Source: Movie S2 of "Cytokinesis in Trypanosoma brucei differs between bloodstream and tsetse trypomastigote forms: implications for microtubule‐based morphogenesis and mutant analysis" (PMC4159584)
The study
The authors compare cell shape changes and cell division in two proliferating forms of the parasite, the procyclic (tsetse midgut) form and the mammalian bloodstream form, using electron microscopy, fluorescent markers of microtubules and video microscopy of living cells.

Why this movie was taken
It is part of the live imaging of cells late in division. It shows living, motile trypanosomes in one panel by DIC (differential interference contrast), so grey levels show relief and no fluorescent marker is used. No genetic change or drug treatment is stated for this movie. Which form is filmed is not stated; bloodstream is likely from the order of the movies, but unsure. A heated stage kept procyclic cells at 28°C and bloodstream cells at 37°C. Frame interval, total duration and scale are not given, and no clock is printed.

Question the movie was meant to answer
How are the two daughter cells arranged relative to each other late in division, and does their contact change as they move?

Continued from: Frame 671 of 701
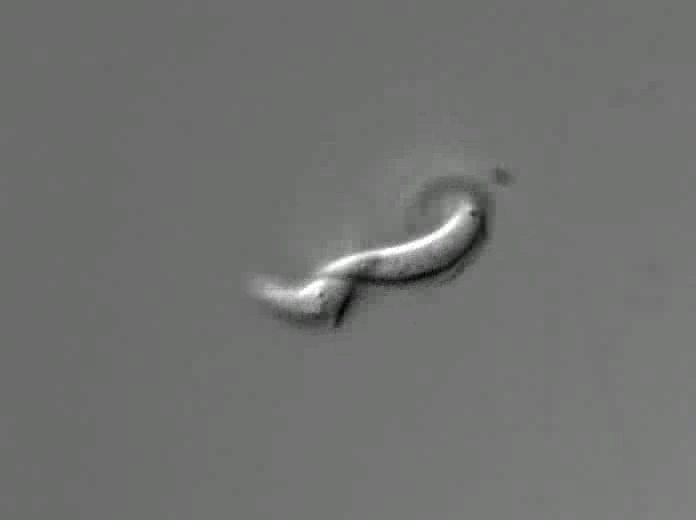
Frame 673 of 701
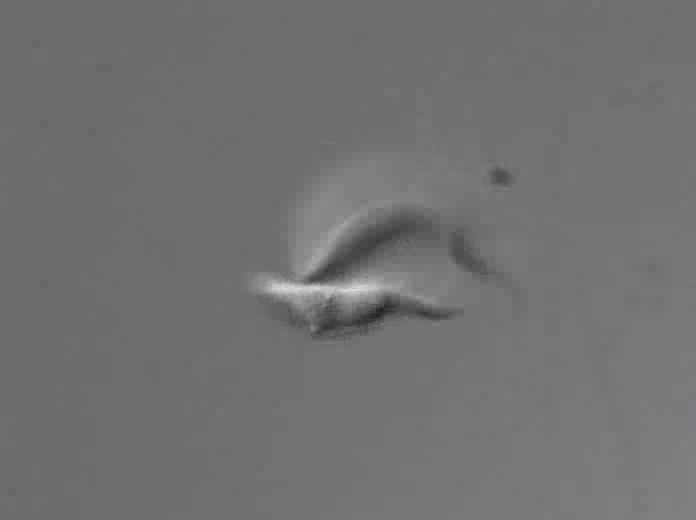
The partner's posterior stays beside its sister while the rest of its body arches out of focus, so the restraint still acts as a hinge. Within one sampled step the S-bend becomes a blurred arch, and the anterior curves over into a thin end, probably the flagellar tip. The apparent break before that end is probably lost contrast where the body turns in depth, not a cut cell. The tip has shifted slightly toward the sister's still end and meets her flank with no visible gap. She is fairly sharp and the partner is not, so this could be overlap, and no thread is resolved.

The sister unfolds her anterior into a tapered, filament-like extension while her posterior stays put. The flank the tip meets is flat, and her peak shows instead on the opposite edge beside granules, where it has usually appeared. Contact therefore does not raise the peak, which again fits a fixed landmark such as the flagellar exit. Abscission remains unproven.

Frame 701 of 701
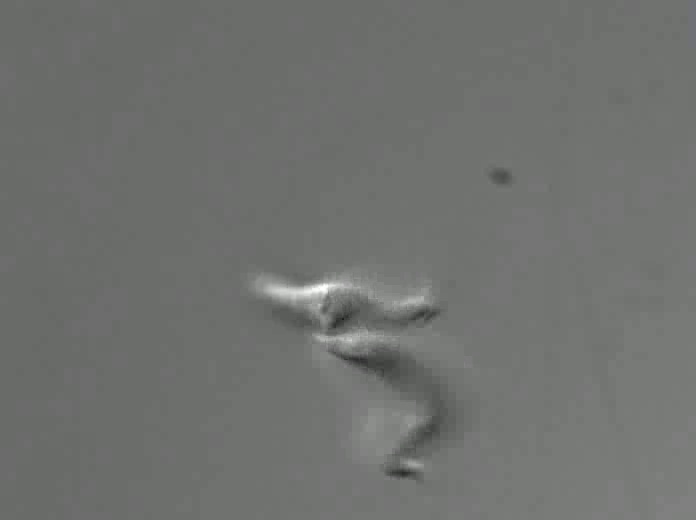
The restraint survives another full swing: the partner crosses its sister within a few frames, returning to the side it left in its earlier fast crossing, and its posterior tip settles beside her peak. That peak is the small point just seen on this edge, next to the granules. The tip has now met both of her edges more than once, and the thread seen at the start reached the edge opposite the peak. A slack bridge crossing over or under her as she rolls would explain contacts on either side; overlap could account for some.

The partner's anterior then curls into a tight hook, uncurls and bends out of focus, while its tip slips slightly toward her still end and back. Its bright rounded body stays a short way forward of the tip while in focus, still either flagellar pocket or vacuole. The sister's anterior sweeps independently.

The movie ends with the daughters paired and each beating its own flagellum. Contact is close but no thread is resolved now, so whether the bridge seen at the start still holds them, or has recently been cut, remains unproven.

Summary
*Trypanosoma brucei* daughters that have cleaved lengthwise each own a flagellum, whose beat bends and rolls a body held in shape by a flexible microtubule corset. Here the two bodies already diverge at frame 1, so the movie shows late division, not furrowing. In frames 3–11 a fine thread joins the partner's tapered posterior to the sister's flank. The partner whips across the sister by frame 37 and then coils, stretches and swings about that tip, yet never swims away, whereas a passing third trypanosome crosses freely (frames 353–355). Both daughters show a filament, probably the flagellar tip, at the end away from the contact. The partner travels round the sister's posterior end, the two cells end to end for a while (553–577), returns (591–595), and crosses her several more times (629–633, 657–661, 673–675). The sister's presumed posterior barely moves while her anterior sweeps independently. The pair is still together at frame 701. A slack posterior bridge best explains this, but the thread is clear only early, and abscission is not seen. Real times are unknown because no frame interval is given.

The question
The movie answers partly. The daughters usually lie with one posterior tip beside the other's flank, short of her still end, and their anteriors free. In procyclic cells the old-flagellum daughter's posterior tip is tied by a thin cytoplasmic thread to the posterior portion of the new-flagellum daughter (PMC9117871); by that pattern the partner would be the old-flagellum daughter, but nothing here marks it. The angle between them changes greatly: nearly perpendicular, nearly parallel (529) or end to end (553–577), and the partner can lie on either side of the sister. Gaps repeatedly open and close, so their apparent contact changes with movement while their pairing persists. Projection, defocus and image compression limit what a missing thread means. In another film of the same study, two posteriorly joined cells part and swim off; that does not happen here. The movie does not show whether the bridge lasts to the end, or exactly where it inserts.

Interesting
1. The small recurrent peak on the sister's flank is probably where her flagellum leaves its pocket: a thin line runs from it toward her anterior (frames 5, 453, 561, 641), and it stays sharp with the partner away. It is probably not the bridge, which first met her opposite edge. Confidence: high that it lasts, moderate on identity. A flagellar or pocket-collar marker would test this.

2. The sister's presumed posterior hardly moves, while the partner roams. She may be stuck to the glass, or the daughters may differ in motility. Confidence: high for the asymmetry, low for its cause. Filming many pairs on non-adhesive surfaces, with the old flagellum marked, would separate these.

3. Vigorous beating from both daughters does not visibly part them, so pulling alone may be insufficient until the bridge is remodelled. Yet beating probably matters: procyclic mutants with paralysed flagella stay joined at their posterior ends, and shaking them rescues separation (reviewed in PMC1579245). Confidence: low, since the late bridge is inferred. Tracking a membrane-labelled bridge in three dimensions while motility is inducibly reduced would show when force becomes limiting.

